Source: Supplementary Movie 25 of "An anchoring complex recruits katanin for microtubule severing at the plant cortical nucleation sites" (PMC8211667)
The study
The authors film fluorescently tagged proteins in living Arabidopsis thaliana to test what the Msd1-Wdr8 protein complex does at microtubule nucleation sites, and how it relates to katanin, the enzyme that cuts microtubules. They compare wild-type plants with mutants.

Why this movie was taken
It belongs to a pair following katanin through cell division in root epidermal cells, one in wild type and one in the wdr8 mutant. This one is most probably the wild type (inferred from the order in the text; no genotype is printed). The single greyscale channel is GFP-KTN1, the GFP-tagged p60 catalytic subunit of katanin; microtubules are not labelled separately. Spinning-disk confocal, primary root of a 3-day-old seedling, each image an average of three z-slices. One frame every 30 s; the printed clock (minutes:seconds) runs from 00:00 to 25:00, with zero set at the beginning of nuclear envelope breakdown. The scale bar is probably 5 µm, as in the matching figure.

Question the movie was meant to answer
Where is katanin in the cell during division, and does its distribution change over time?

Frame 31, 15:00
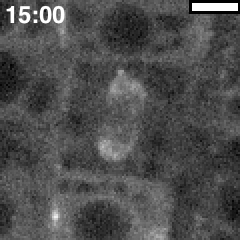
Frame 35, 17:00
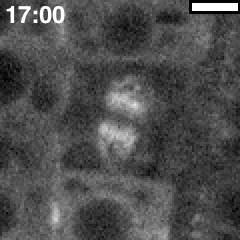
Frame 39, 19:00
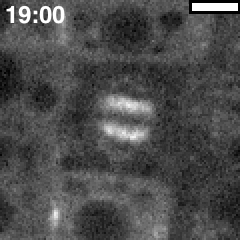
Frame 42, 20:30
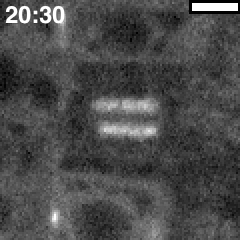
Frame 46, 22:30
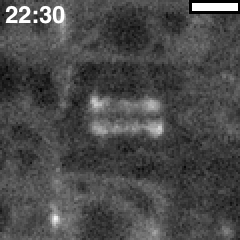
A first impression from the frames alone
Katanin loads sharply at anaphase, and the cytoplasm stays unusually dark even when the phragmoplast later loses signal. Seen: the array carries only weak haze and polar caps at 14:00, is clearly brighter throughout both halves by 15:30-16:00, and is brightest around 17:30-19:00. From about 18:30 the cytoplasm above and below the bands looks evenly dark across the cell width, while the neighbours stay brighter. By 24:00-25:00 the centres of both bands have lost most of their katanin, yet the cytoplasm does not visibly brighten. Inference: poleward-to-equator movement alone may not explain the rise. A switch at mitotic exit could raise katanin's affinity for microtubules and drain the soluble pool, and some katanin may later be degraded or stay bound outside the imaged slices. Reforming nuclei, vesicle-rich cytoplasm or bleaching could also darken these regions. The notes treat this stage mainly as redistribution.

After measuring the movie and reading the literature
Cytoplasmic katanin falls as the phragmoplast loads
In four of four dividing plant root cells measured, the microtubule-cutting enzyme katanin builds up on the division apparatus at anaphase while its signal in the surrounding cytoplasm falls; what causes the shift was not tested by these movies.

The cause of this katanin shift cannot be tested with these movies: tubulin, an inert cytosolic marker, FRAP and full stacks are all missing. What can be counted is the pattern. In four of four dividing root cells, in three movies, katanin builds up on the division array at anaphase while cytoplasmic katanin signal falls. In the wild-type Movie 25 the array more than doubles between 14:00 and 17:00 and cytoplasm drops from about 67 to 54 grey units while neighbours stay flat. The changes coincide within about a minute in all four cells. Two cells in one field do it at different times, which argues against bleaching.

The paper's Methods mention background subtraction. Simulating it on a brightening array with unchanged cytoplasm darkened the cytoplasm by at most 2 units, against 12 to 19 observed.

The first reader wondered why the cytoplasm does not refill as the band centres fade. Early on the katanin seems not to have left: edges brighten, and when pixels are weighted for a disc opening into a ring, total array signal rises from peak to disc in four of four cells. This assumes axial symmetry. It does not hold to the end: in both cells filmed longer the weighted total later declines, and raw cytoplasm still does not rise. Bleaching, disassembly or degradation could explain that; I cannot separate them.

Other results count against simple draining. One wdr8 strip did not darken, and its neighbours drift down about 6%. Binding accounts for only about 30-60% of the wild-type loss and more than all of the wdr8 loss. Structures that look like daughter nuclei appear in the cytoplasm, and Msd1a, an imperfect control, also falls in one of two cells. Exclusion by organelles probably contributes.

A binding switch is plausible, not shown. In two of two two-colour cells Msd1a is already on the metaphase spindle when katanin is low; katanin then rises several-fold and Msd1a 1.1-1.6-fold, depending on threshold.

The source paper already reports accumulation after anaphase, and Fig. 5b shows the dark surround uncommented. The nearest other paper I opened describes minimal spindle and prominent phragmoplast katanin. What is left as new is modest: the coincident, lasting fall in cytoplasmic signal. Full stacks with free red fluorophore and tubulin, plus FRAP across anaphase, would decide it.

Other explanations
1. Image processing, bleaching, focus or scaling (about 5%): tested by rolling-ball simulation, noise autocorrelation and neighbours. The exact settings used for Fig. 5b are not stated, so a nonstandard step is not excluded. wdr8 neighbours drift down about 6%, so roughly half of its raw drop could be shared drift; its ratio still falls 0.88 -> 0.80.
2. Exclusion by reforming nuclei, vesicles or organelles: sole cause about 15%, contributor about 60%. Ovals beside the late wdr8 bands look like daughter nuclei. Against it as sole cause: corners and sides also fall, starting with loading. The Msd1a comparison separates them in cell A only; in cell B both channels fall (B KTN1 98 -> 91, Msd1a 109 -> 99).
3. Redistribution within the array alone (about 5%): array signal more than doubles while cytoplasm falls in 2 of 2 single-channel movies.
4. Degradation (contributor about 15%): the wild-type balance falls 32 -> 23-25 but wdr8 stays 78 -> 80-82; the late Movie 24 decline could reflect bleaching, array disassembly or degradation.
5. More microtubules, not higher affinity (about 35%): tubulin not imaged.
6. Wdr8-dependent loading: disfavoured by the single wdr8 cell here; the authors report eight similar wdr8 events.

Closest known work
NEAREST: PMC9891169 (opened in passages): GFP-KTN1 is minimal on spindles, prominent on preprophase band and phragmoplast, enriched at distal ends; cites PP2A dephosphorylation stabilising KTN1. Same binding pattern. Left as new: the coincident fall of cytoplasmic signal and its persistence (4 of 4 cells here).
PMC8211667 (source, opened in passages): same loading, no pool.
PMC10095862 (opened in passages): CORD4/5 confine katanin to distal phragmoplast; separate mitotic recruitment.
PMC6421500 (opened in passages): phosphorylation reduces MAP65 binding to the spindle, an analogous switch; says plant katanin was not yet shown to be phospho-regulated.
PMC3841192 (opened in passages): rat katanin p60 goes from poles to midzone at anaphase; fixed cells.
PMC5443160 (opened in passages): ktn1-2 mitotic arrays, tubulin marker.
PMC11074315 (abstract only): phragmoplast disc-to-ring.
PMC3540178 could not be opened; the CORD4 primary paper was not found.

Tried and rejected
Net loss of katanin from the phragmoplast during disc-to-ring change: not supported, weighted total rises in 4 of 4 cells. Claim that katanin stays bound to the end: dropped, because it later declines in 2 of 2 long-filmed cells. Background-subtraction halo: simulated, too small; the positive control (cytoplasm lowered by 13) was recovered but weakened to -2 to -10, so such processing would hide rather than create a drop. Msd1a as an inert volume marker: rejected, it binds the array and its offset-corrected values go negative. My earlier 10-fold KTN1 rise: narrowed to a threshold-dependent range. Exact share of pool drained: not determinable.

